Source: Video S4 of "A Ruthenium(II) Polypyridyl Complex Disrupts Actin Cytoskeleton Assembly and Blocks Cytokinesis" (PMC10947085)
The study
The authors test what the complex [(Ru(phen)2)2(tpphz)]4+, called RuRuPhen, does to proteins in the test tube and to living human cancer cells. Earlier work had shown that live cells take it up and that it can be used to image DNA.

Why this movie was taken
It is one of the time-lapse films of treated cells, to compare with untreated ones. The cells are A2780-CP70 (CP70), treated with 100 µM RuRuPhen and filmed from 0 to 20 h. It is a single field, 121 frames, so about 10 min apart if evenly spaced. Grey is transmitted light. Red is not explained in the text; it may be light emitted by RuRuPhen itself, but this is unsure. Part of the first frame is black. No clock or scale bar is visible.

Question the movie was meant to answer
How do the cells look, move and divide over 20 h with the complex, compared with untreated cells?

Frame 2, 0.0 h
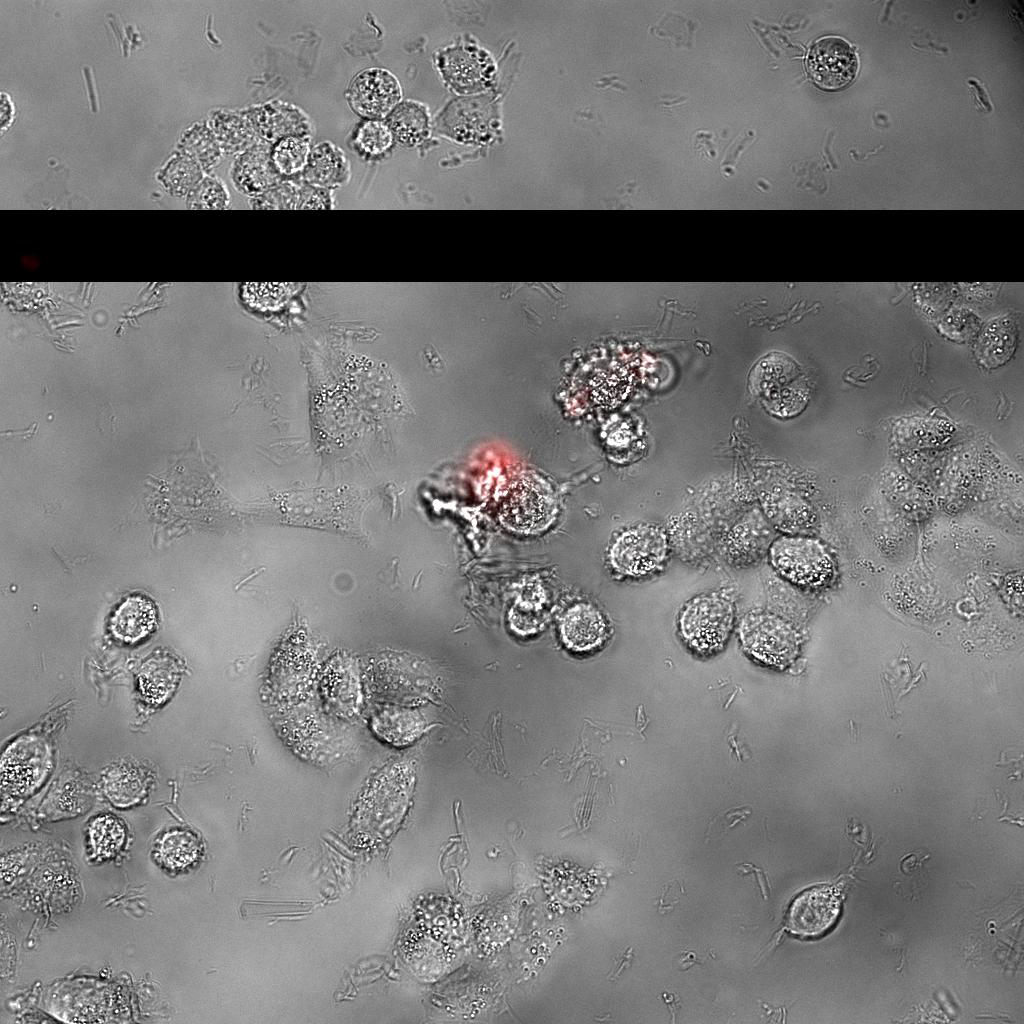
These are A2780-CP70 cells, known from other work as a cisplatin-resistant human ovarian cancer line. They normally grip the dish through adhesions, spread with actin-driven edges, crawl, and round up briefly to divide. The experiment asks whether they keep doing this over 20 h in RuRuPhen, a 4+ ruthenium complex. Dinuclear Ru-tpphz probes are almost dark in water and bright when bound to DNA (PMC4298790), so signal would report binding as well as uptake. That the signal here is RuRuPhen emission is probable, not established.

Only the strip above the black band belongs to the start; the lower part repeats a frame from about 4.9 h, so its flat cells and signal-bearing clumps say nothing about the starting state. In the strip the population is mixed. Thin cells sit in contact as an island, a few neighbours are more compact with dark vesicles, and others are rounded, which could mean mitosis, incomplete attachment or stress; one frame cannot separate these. No cell there shows signal, so little complex has reached bright binding sites. The rod-like fragments between cells are absent from the untreated films, so they are more probably precipitate linked to the treatment than cell debris.

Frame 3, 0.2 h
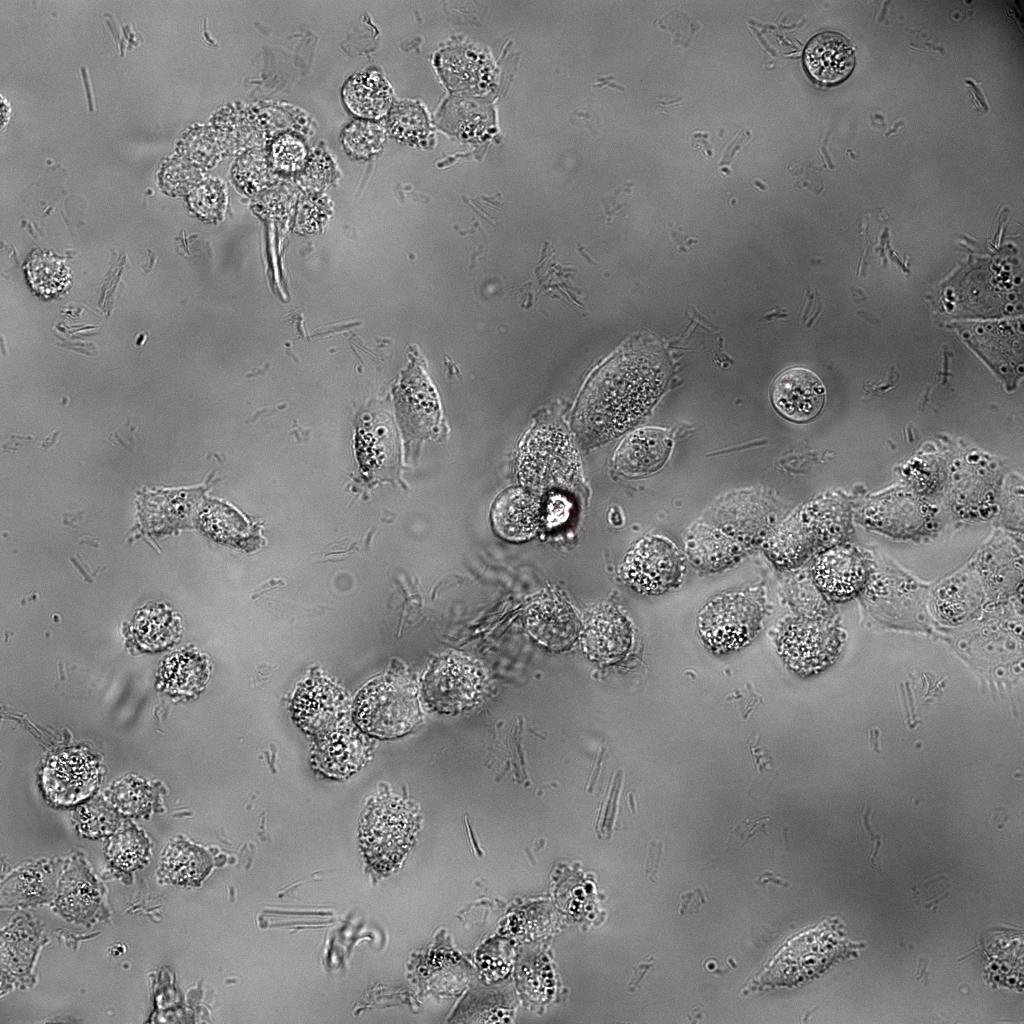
The cells barely change over these ten minutes: the upper island and its rounded neighbours keep their positions and contacts, with only small shape changes, as expected of slowly crawling epithelial-type cells.

This is the first frame showing the whole field, and it is the safer baseline. Many cells are compact with short spiky edges, suggesting partial attachment or retraction, while a few, such as the large elongated cell in the centre, are spread. Several hold dark vesicles, perhaps endolysosomes or lipid droplets. Two isolated cells are smooth spheres, which may be mitotic. Almost none show signal, so bright RuRuPhen binding is not evident inside them. One shrunken, highly refractile body pressed against two central cells is probably a dead cell; faint signal borders it. It was there when filming began, so its death need not be due to the complex. Rod-like fragments lie across the whole dish between the cells.

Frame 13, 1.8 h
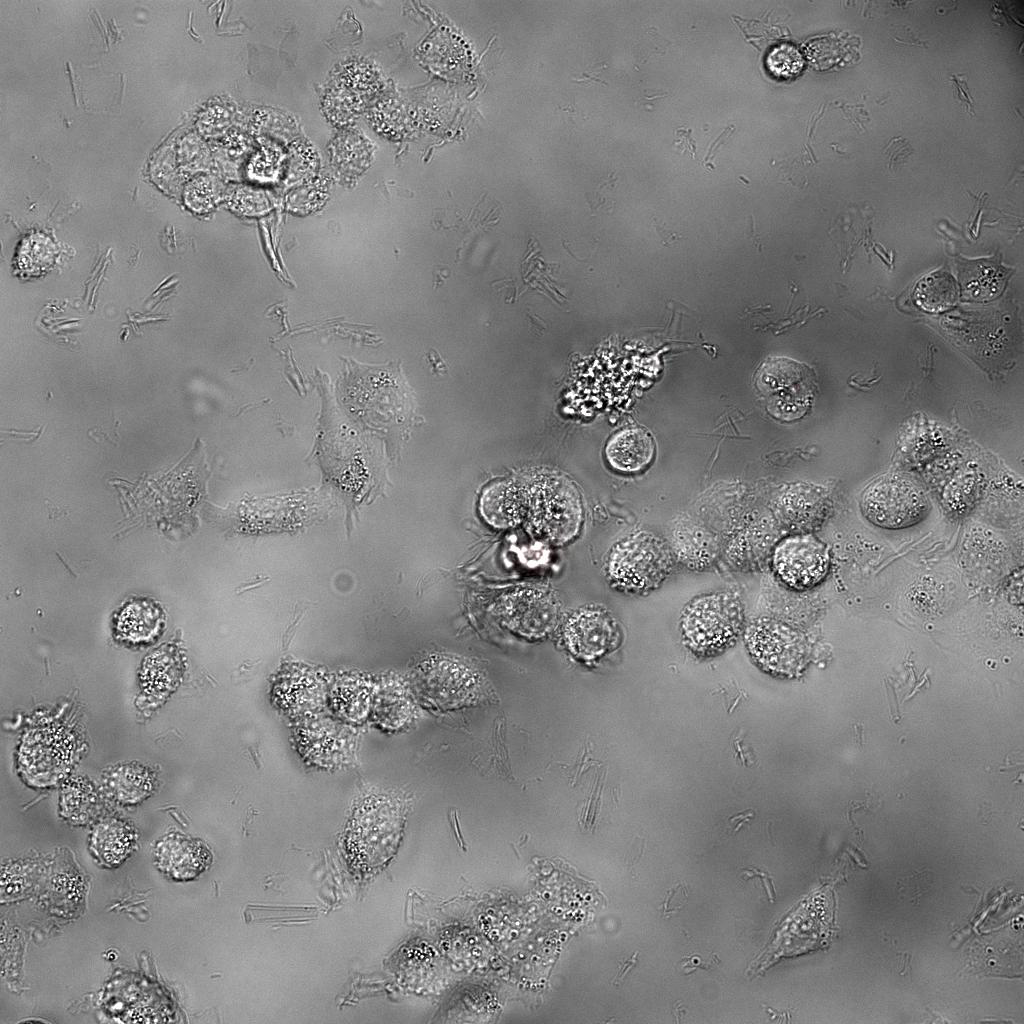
The population is still dividing, while at least one cell dies. One rounded cell had cleaved into two lobes by 0.5 h, and its daughters stay paired and begin to flatten. A cell in the lower chain rounds by 0.7 h and is two cells by 1.0 h. Spindle and contractile ring therefore still work in RuRuPhen, at least in cells probably already committed to mitosis. The small spindle-shaped cell beside the large one has also rounded, through mitotic entry or stress.

The large elongated cell holds its shape until 1.3 h, then by 1.5 h collapses into a mass of blebs. This suggests apoptosis, in which actomyosin contraction drives blebbing, though the cause is unknown. It stays dark, so its membrane may still exclude the complex. The older dead body, now lobed, keeps faint signal.

Several compact cells, notably the left-hand pairs, have spread thin, favouring ongoing attachment over lasting retraction. Living cells remain essentially dark.

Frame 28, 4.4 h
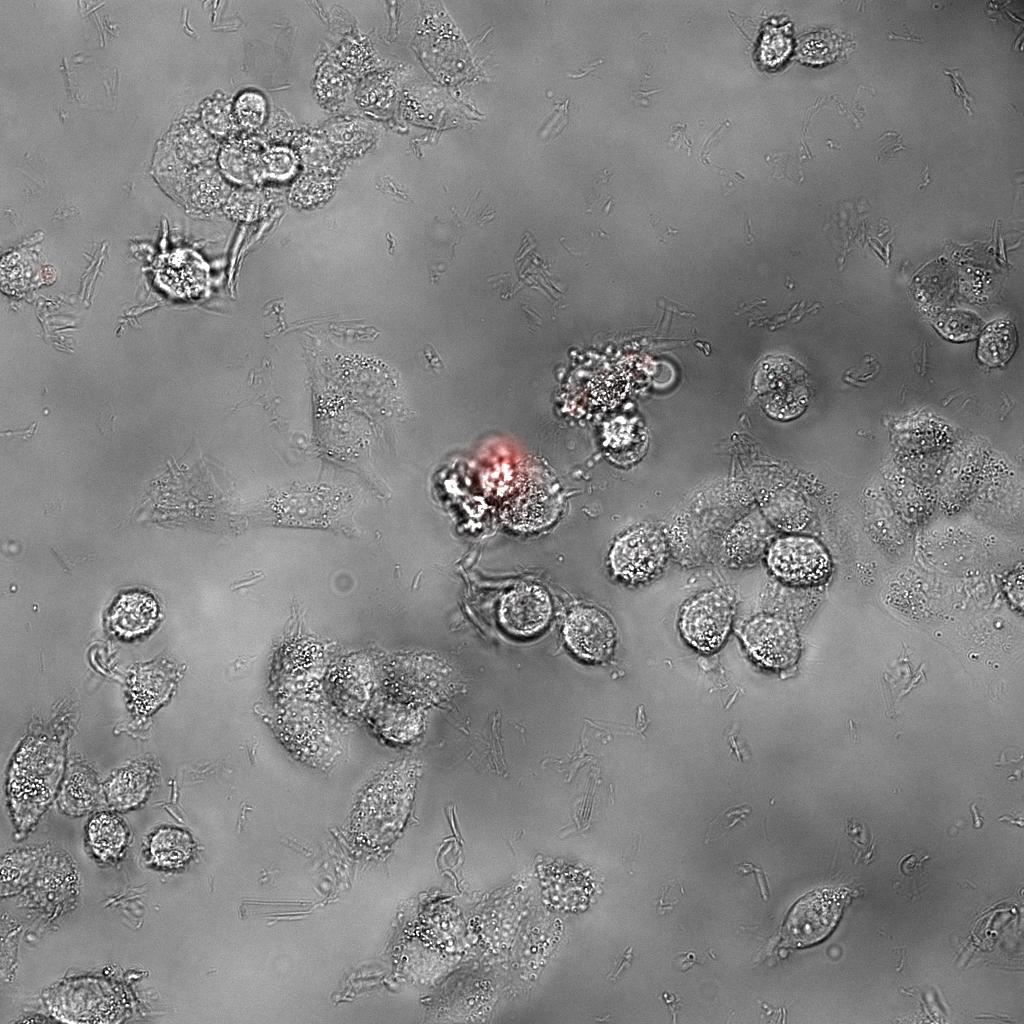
Death is now spreading locally while other cells still divide. The small rounded cell beside the blebbed one carries a bar at 2.0 h, probably its metaphase plate, and is two bodies by 2.7 h, so its rounding was mitotic. By 3.2 h one daughter is granular and blebbing over its partner: it finished cleavage but may not survive. At the right edge, a flat cell rounds from its neighbours by 3.4 h, elongates at 3.9 h and is two cells by 4.0 h. At the top of the upper island another rounds into a smooth sphere by 4.0 h and is replaced by smaller bodies at 4.2 h, probably daughters.

In the cluster around the older dead body, one cell rounds, then collapses into blebs by 3.7 h. The dead body's signal strengthens and blurs as it is lifted out of focus with the cluster. The cell that blebbed at 1.5 h stayed mostly dark for about two hours, then gains patchy signal, consistent with late membrane leakage exposing RuRuPhen to nucleic acid.

A spiky cell enters from the left edge and reaches the island in about an hour, doubling back on the way, so it may be drifting. Attached living cells remain essentially dark.

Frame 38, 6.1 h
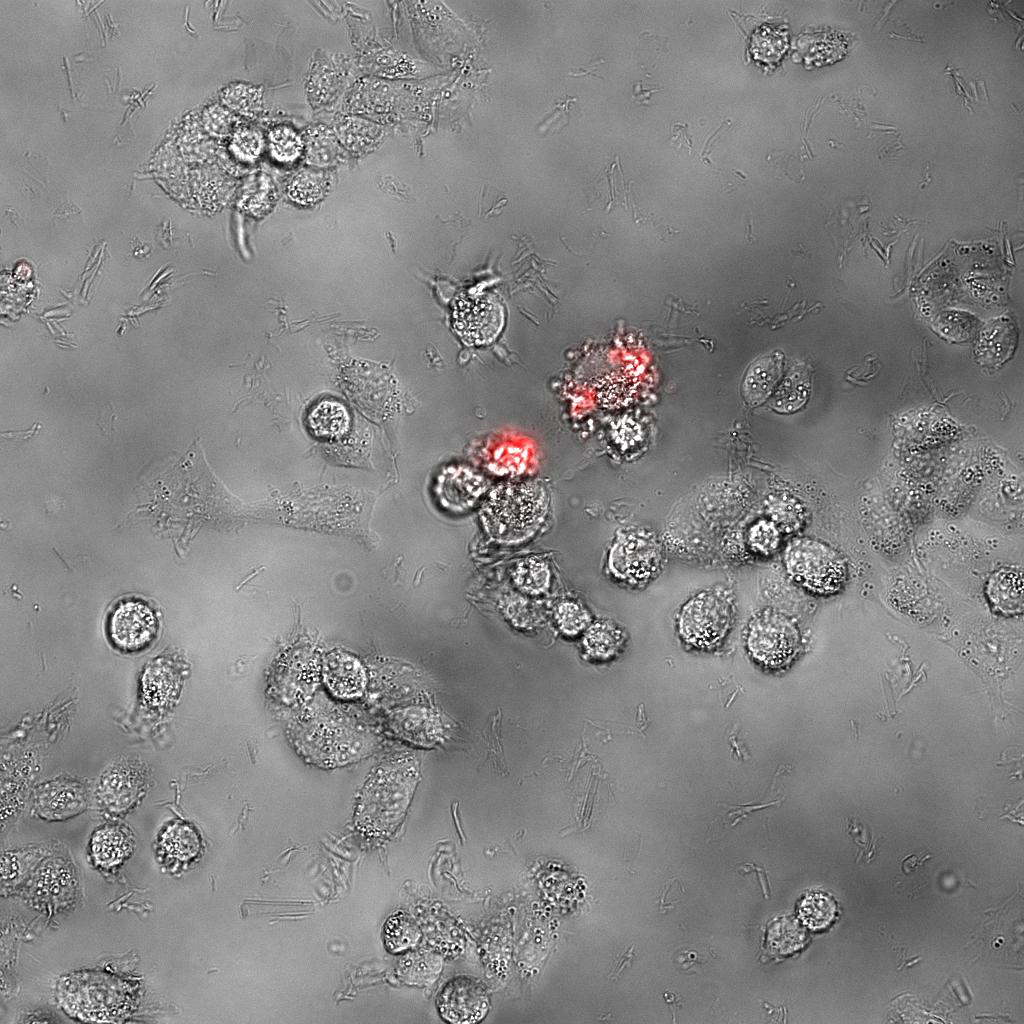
Mitosis comes in a burst five to six hours into RuRuPhen. The isolated spindle-shaped cell releases its grip and rounds by 5.2 h, shows a bar across its centre at 5.5 h, probably the metaphase plate, then furrows by 5.7 h and separates. Both cells below the dead cluster divide, one by 4.5 h, the other by 5.9 h. A very flat cell beside them rounds at 5.4 h and is two by 6.1 h, one daughter spreading at once. Cells in the lower group and the right-hand cluster also cleave by 5.7 to 5.9 h. Cells can therefore still enter mitosis, not merely finish it, although these may have replicated their DNA before treatment. Dividing cells stay dark, arguing against abundant brightly emitting complex around their chromosomes.

The cell that blebbed at 1.5 h now has two intense patches around a dark oval, so bright sites, probably leaky debris or nucleic acid, spread unevenly. The older dead body also brightens, partly through refocusing.

Its collapsed neighbour shrinks to a dark, branched remnant, then is spherical again from 5.4 h, through recovery or necrotic swelling, so its death is unproven. The spiky cell keeps wandering.

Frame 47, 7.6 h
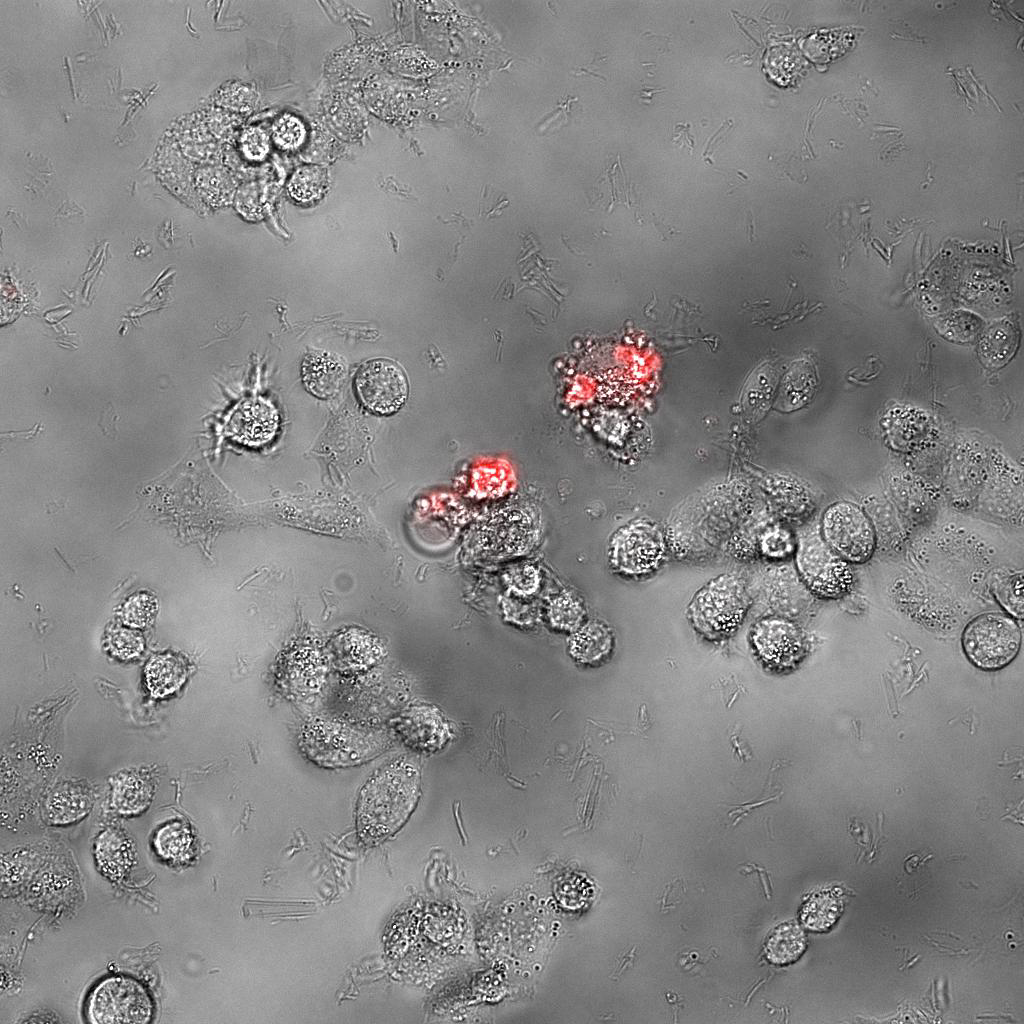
The rounded neighbour of the older dead body now shows that it is dying, not recovering. By 6.9 h its membrane has ballooned into a clear, empty-looking bleb while its granular remains condense to one side and gain signal from about 7.2 h, some three and a half hours after it first collapsed. That fits necrotic swelling, or secondary necrosis after earlier blebbing, with the failing membrane probably letting RuRuPhen reach nucleic acid. Signal here again follows visible death.

Division continues alongside. By 6.2 h the isolated rounded cell near the left edge has split, its daughters still rounded and paired, and a cell at the bottom edge has cleaved too. Of the daughters that separated at 5.7 h, one becomes oval with short processes while the other stays compact, so regaining adhesion is uneven. A cell at the right edge becomes a smooth sphere from 7.1 h and the large cell at the lower left does so by 7.4 h, both probably entering mitosis, though swelling is possible.

The spiky cell reaches the upper island by 6.7 h, then moves away, consistent with loose attachment. Attached living cells still show no clear signal.

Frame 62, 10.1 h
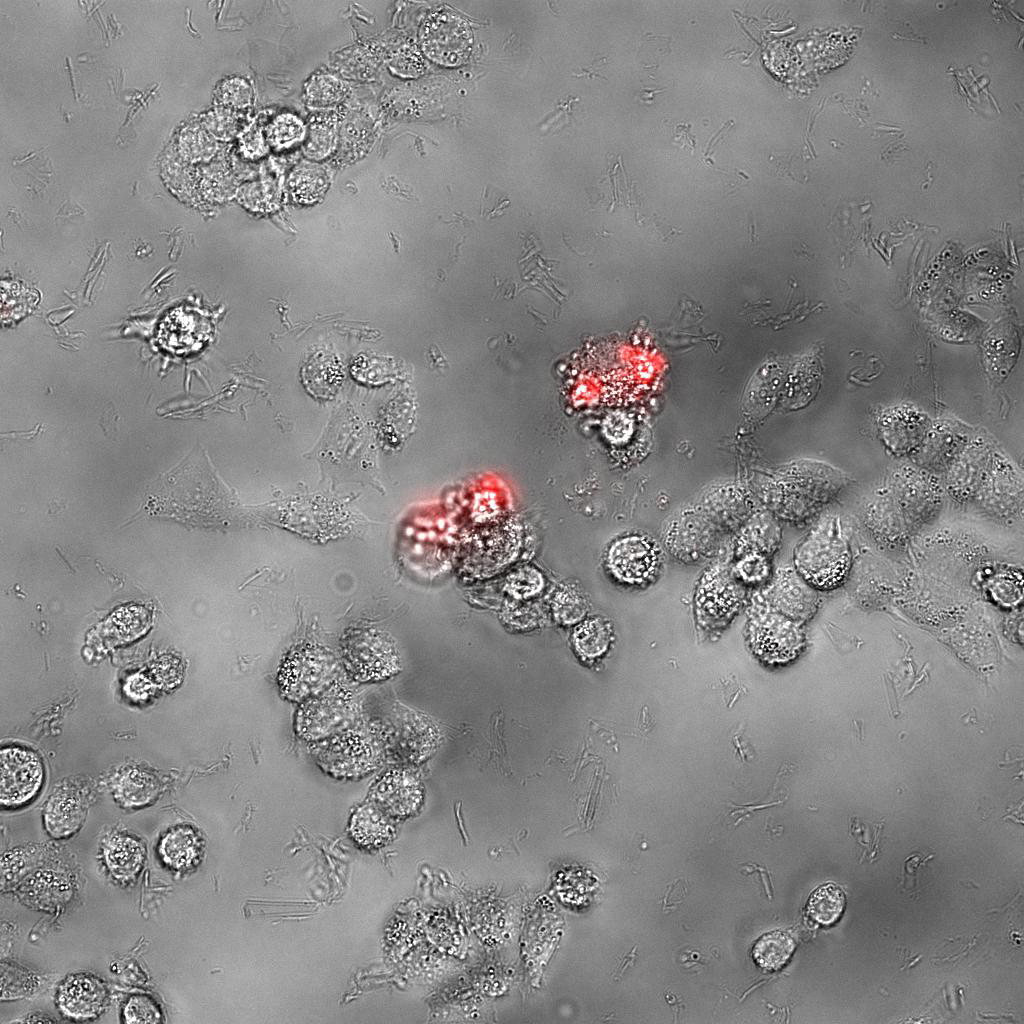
Cells are still entering and completing mitosis eight to nine hours into RuRuPhen, so the mitotic machinery keeps working. The smooth sphere at the lower left has divided by 7.9 h, confirming that its rounding was mitotic, and the sphere at the right edge has split by 7.7 h. The rounded cell above the large flat cell also splits by then, and its daughters later elongate; a cell in the right-hand cluster follows by 7.9 h. Below the lower central group, an attached oval cell rounds by 8.2 h and is two cells by 8.9 h, as quick as earlier divisions. A member of the left-hand trio rounds and divides by 8.6 h, but one daughter soon turns small and refractile, perhaps from poor adhesion. None of these dividing cells shows bright signal.

The cell beside the right-hand island withdraws its contact and stays round for over an hour without cleaving, which may mean mitotic delay, detachment or stress.

In the ballooned dying cell, diffuse signal now spreads over the formerly clear bleb. RuRuPhen is probably staining released contents as the membrane fails, though defocus contributes. Attached living cells remain dark.

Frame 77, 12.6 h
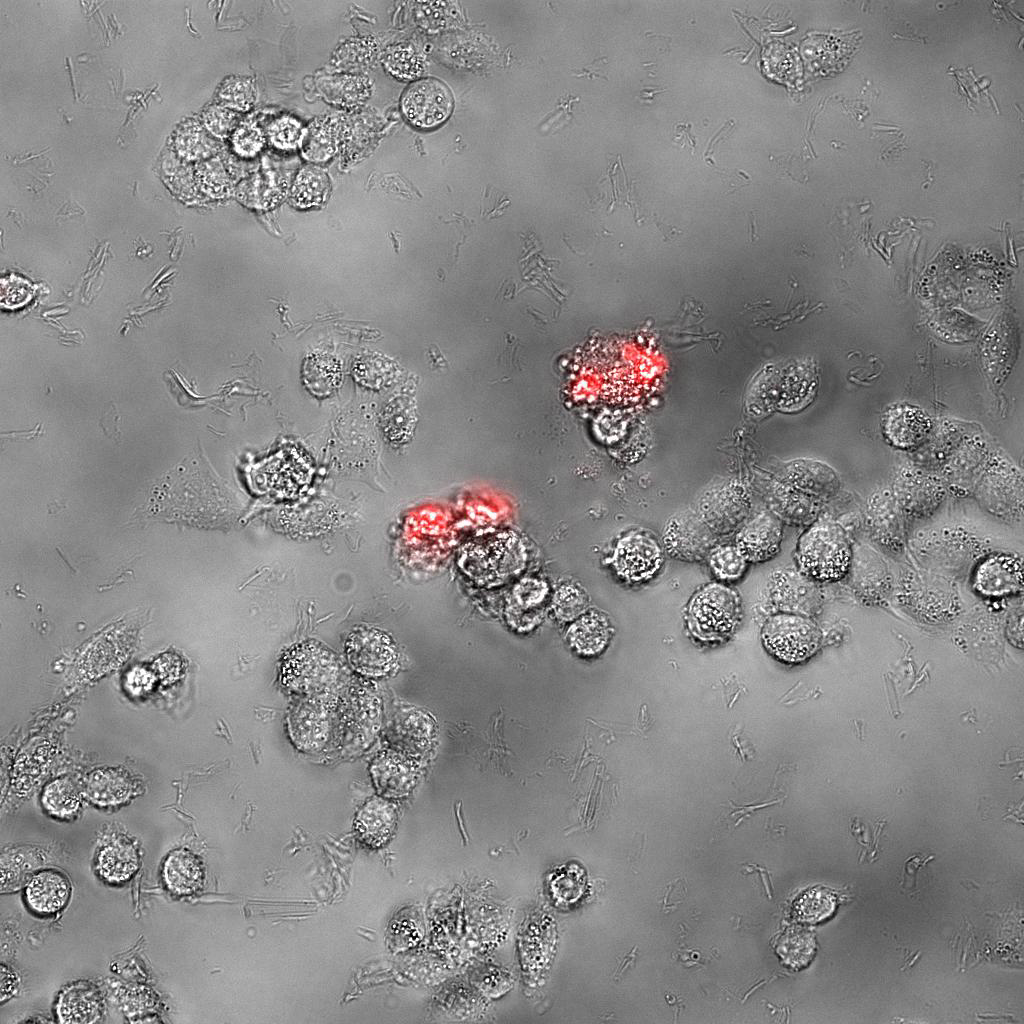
Cells are still rounding, respreading and sliding past one another ten to twelve hours into RuRuPhen, but fewer of them divide than in the hours before. The smooth sphere at the left edge is gone by 10.3 h, replaced by smaller cells, which probably means division, though the frame edge hides part of it. Nearby, a compact oval cell spreads into a broad, tapered sheet by 11.8 h, so it can still build and hold adhesions. A cell beside the upper island rounds smoothly by 12.3 h and a flat cell at the lower left by 12.4 h, both probably entering mitosis.

The round cell near the right-hand island is still undivided. Other cells here cleaved within about an hour of rounding, so this is either prolonged mitotic arrest or, perhaps more likely, detachment or stress. A neighbour also pulls free and rounds without cleaving.

The spiky cell passes over the flat cells, which barely respond, consistent with loose attachment. Signal in the ballooned cell sharpens over its condensed remains, partly through refocusing; attached living cells remain dark.

